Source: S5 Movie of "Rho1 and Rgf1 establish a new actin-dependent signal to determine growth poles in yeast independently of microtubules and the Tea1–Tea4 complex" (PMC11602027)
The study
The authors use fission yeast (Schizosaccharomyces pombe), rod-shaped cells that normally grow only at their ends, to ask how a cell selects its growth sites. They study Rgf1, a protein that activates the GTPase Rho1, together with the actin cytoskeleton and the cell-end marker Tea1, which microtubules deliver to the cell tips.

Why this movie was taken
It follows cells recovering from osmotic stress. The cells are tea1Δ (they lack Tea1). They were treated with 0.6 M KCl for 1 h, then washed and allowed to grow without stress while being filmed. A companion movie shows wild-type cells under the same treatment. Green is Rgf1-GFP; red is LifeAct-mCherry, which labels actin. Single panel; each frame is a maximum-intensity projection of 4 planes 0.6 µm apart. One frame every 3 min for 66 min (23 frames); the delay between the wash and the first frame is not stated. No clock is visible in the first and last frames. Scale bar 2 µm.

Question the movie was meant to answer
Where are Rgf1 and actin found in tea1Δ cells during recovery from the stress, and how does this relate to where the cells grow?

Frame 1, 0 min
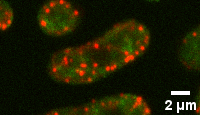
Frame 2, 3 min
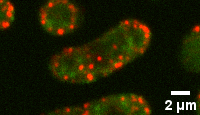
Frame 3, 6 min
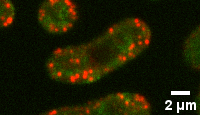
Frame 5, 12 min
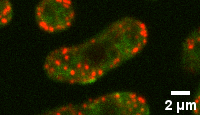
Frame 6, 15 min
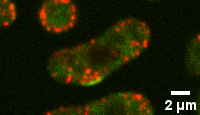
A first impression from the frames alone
A local actin patch group may precede or coincide with the first Rgf1 at the future growth site. The summary says Rgf1 led and most actin followed, which holds for cell-wide commitment but perhaps not for site initiation. The frames show a bright pair of patches near the future site at 3 min with no visible Rgf1. About six patches sit there at 6 min beside a barely detectable Rgf1 spot, and a dense patch group lies on the first clear Rgf1 crescent at 9 min. The patches then thin at 12 min while Rgf1 stays. Inference: a chance actin cluster or its associated traffic could seed the zone, and Rgf1 could then convert it into a lasting one. The alternative is that an unseen polarity activity, such as Cdc42, starts both. Other clusters, such as the tip arc at 3 min, did not gain Rgf1, so actin alone is not sufficient.

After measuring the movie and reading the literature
Actin and Rgf1 reach branch site together
In the one fission yeast cell that can be followed, actin patches and the growth regulator Rgf1 became concentrated at the future branch within the same few minutes after salt stress, and the actin spots seen there earlier were no denser than elsewhere in the cell, so the movie does not show actin going first.

Fission yeast without Tea1 often start a branch from their side after salt stress. Did a group of actin patches sit at the future branch before the Rho1 activator Rgf1, as if actin chose the place? The tests that would settle this (second-scale imaging, a Cdc42 reporter, blocking patches) cannot be run here, and only one cell shows the event.

The frames contain what the first reader saw: two bright patches near the site at 3 min, several at 6 min, a dense group on the first clear Rgf1 crescent at 9 min, and fewer at 12 min. At 3 min, however, the site is ordinary: 76 grey levels against 68+-24 elsewhere, and neither protein tops the rest of the cell under any window setting. At 6 min both have begun to rise. Rgf1 is above everywhere else in 12 of 12 settings at the site centre and actin in 3 of 9, but in an identical window their enrichments are equal (41% actin, 39% Rgf1), so neither leads measurably. Five of eight frames hold an equal or larger actin cluster elsewhere, and the top clusters elsewhere at 0 and 3 min gained no Rgf1. Bleed-through is too small to matter.

Some measurements lean the other way. Just tipward of the crescent at 6 min, actin is high in 5 of 9 settings where Rgf1 is high in only 2 of 12. In the wild-type movie, actin concentrates at both tips within 3 min while Rgf1 strengthens over about half an hour (also S5E). Those are old tips with Tea1, not new side sites, but they show that actin can polarise before strong Rgf1. In contrast, a tea4-delta cell in S5E has Rgf1 spots on its flank from the first frame, near the later crescent.

A cell lacking both Rgf1 and Tea1 builds a lasting side focus of actin and grows a branch from it. Rgf1 is thus not strictly needed to make an actin zone last, at least without stress and in that one cell.

The best account is near-simultaneous arrival in this cell. What chose the site is untested; Cdc42 is a candidate because its active form makes side patches when actin is depolymerised (PMC5106388). The paper already shows this cell in Fig 5F, says the two 'appear simultaneously' and suggests feedback, and its authors answered a reviewer who raised actin acting upstream. Only the frame-level timing of one cell is added, and actin precedence is neither shown nor excluded.

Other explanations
1. An actin cluster seeds the site and Rgf1 then stabilises it (first reader). About 15%. For: tipward actin at 6 min; actin ahead of Rgf1 at 2 of 2 wild-type tips; LatA removes Rgf1 from tips (S5D). Against: no enrichment at 3 min; 6-min cluster equalled elsewhere in 5 of 8 frames; other clusters not converted; S3 zone lasts without Rgf1.
2. Rgf1, or its mark, comes first and gathers actin. About 10%. For: Rgf1 tops the cell at 6 min in 12/12 settings against 3/9 for actin; in the tea4-delta cell of S5E Rgf1 spots lie on the flank at 0 min, near the later crescent (actin not imaged). Against: equal fractional enrichment in a matched window; S3 gathers actin without Rgf1.
3. Face-on patches projected onto the edge. About 5% as the whole explanation; probably adds to the 6-min group, several of whose patches lie inside the outline. Cannot explain the sustained zone.
4. Red-to-green bleed-through: excluded (2.5+-0.6 levels per patch).

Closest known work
Nearest: PMC11602027 (source; opened): same cell, already states simultaneous appearance and feedback. Left as new: only the frame-level measurement that neither signal is enriched at 3 min and both are at 6-9 min, in one cell.
PMC11326927 (Bgs1; passages opened): sterol-rich domains define prospective growth sites and actin patches collaborate with Tea1-Tea4; no Rgf1 onset in the passages read.
PMC5106388 (Sty1-Cdc42; passages opened): active Cdc42 forms ectopic side patches when actin is depolymerised by LatA; different stress, Tea1 present, no Rgf1.
PMC3240611 (spheroplasts; passages opened): de novo growth zones form without Tea1, influenced by the Cdc42 pathway.
PMC4383620 (Cdc42 polarization independent of actin-based trafficking; abstract only). PMC4985162 (exocytosis induces cortical actin and endocytosis in budding yeast; abstract only).

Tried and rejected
The first cortical profile gave NaNs and a shifted site (actin z 0.4 and Rgf1 z 5.3 at 6 min there); replaced by nearest-contour binning. My first draft said S4 could not inform order; rereading a check shows actin polarising ahead of Rgf1 at both tips, now counted against my reading. My hint that Rgf1 was first at 6 min was dropped after the matched-window test. Rim-minus-inner Rgf1 contrast at 6 min is only z 2.1, although above all other windows. Lagged actin-Rgf1 correlations are 0.3-0.8 at every lag and give no direction. The faint green rim at 3 min is not distinguishable from elsewhere. Wild-type tip ratios use background 18 (green) and 9 (red) from the frame medians of the main movie, and part of the Rgf1 ratio rise comes from the falling middle value. S3 fractions come from a saturated overlay.

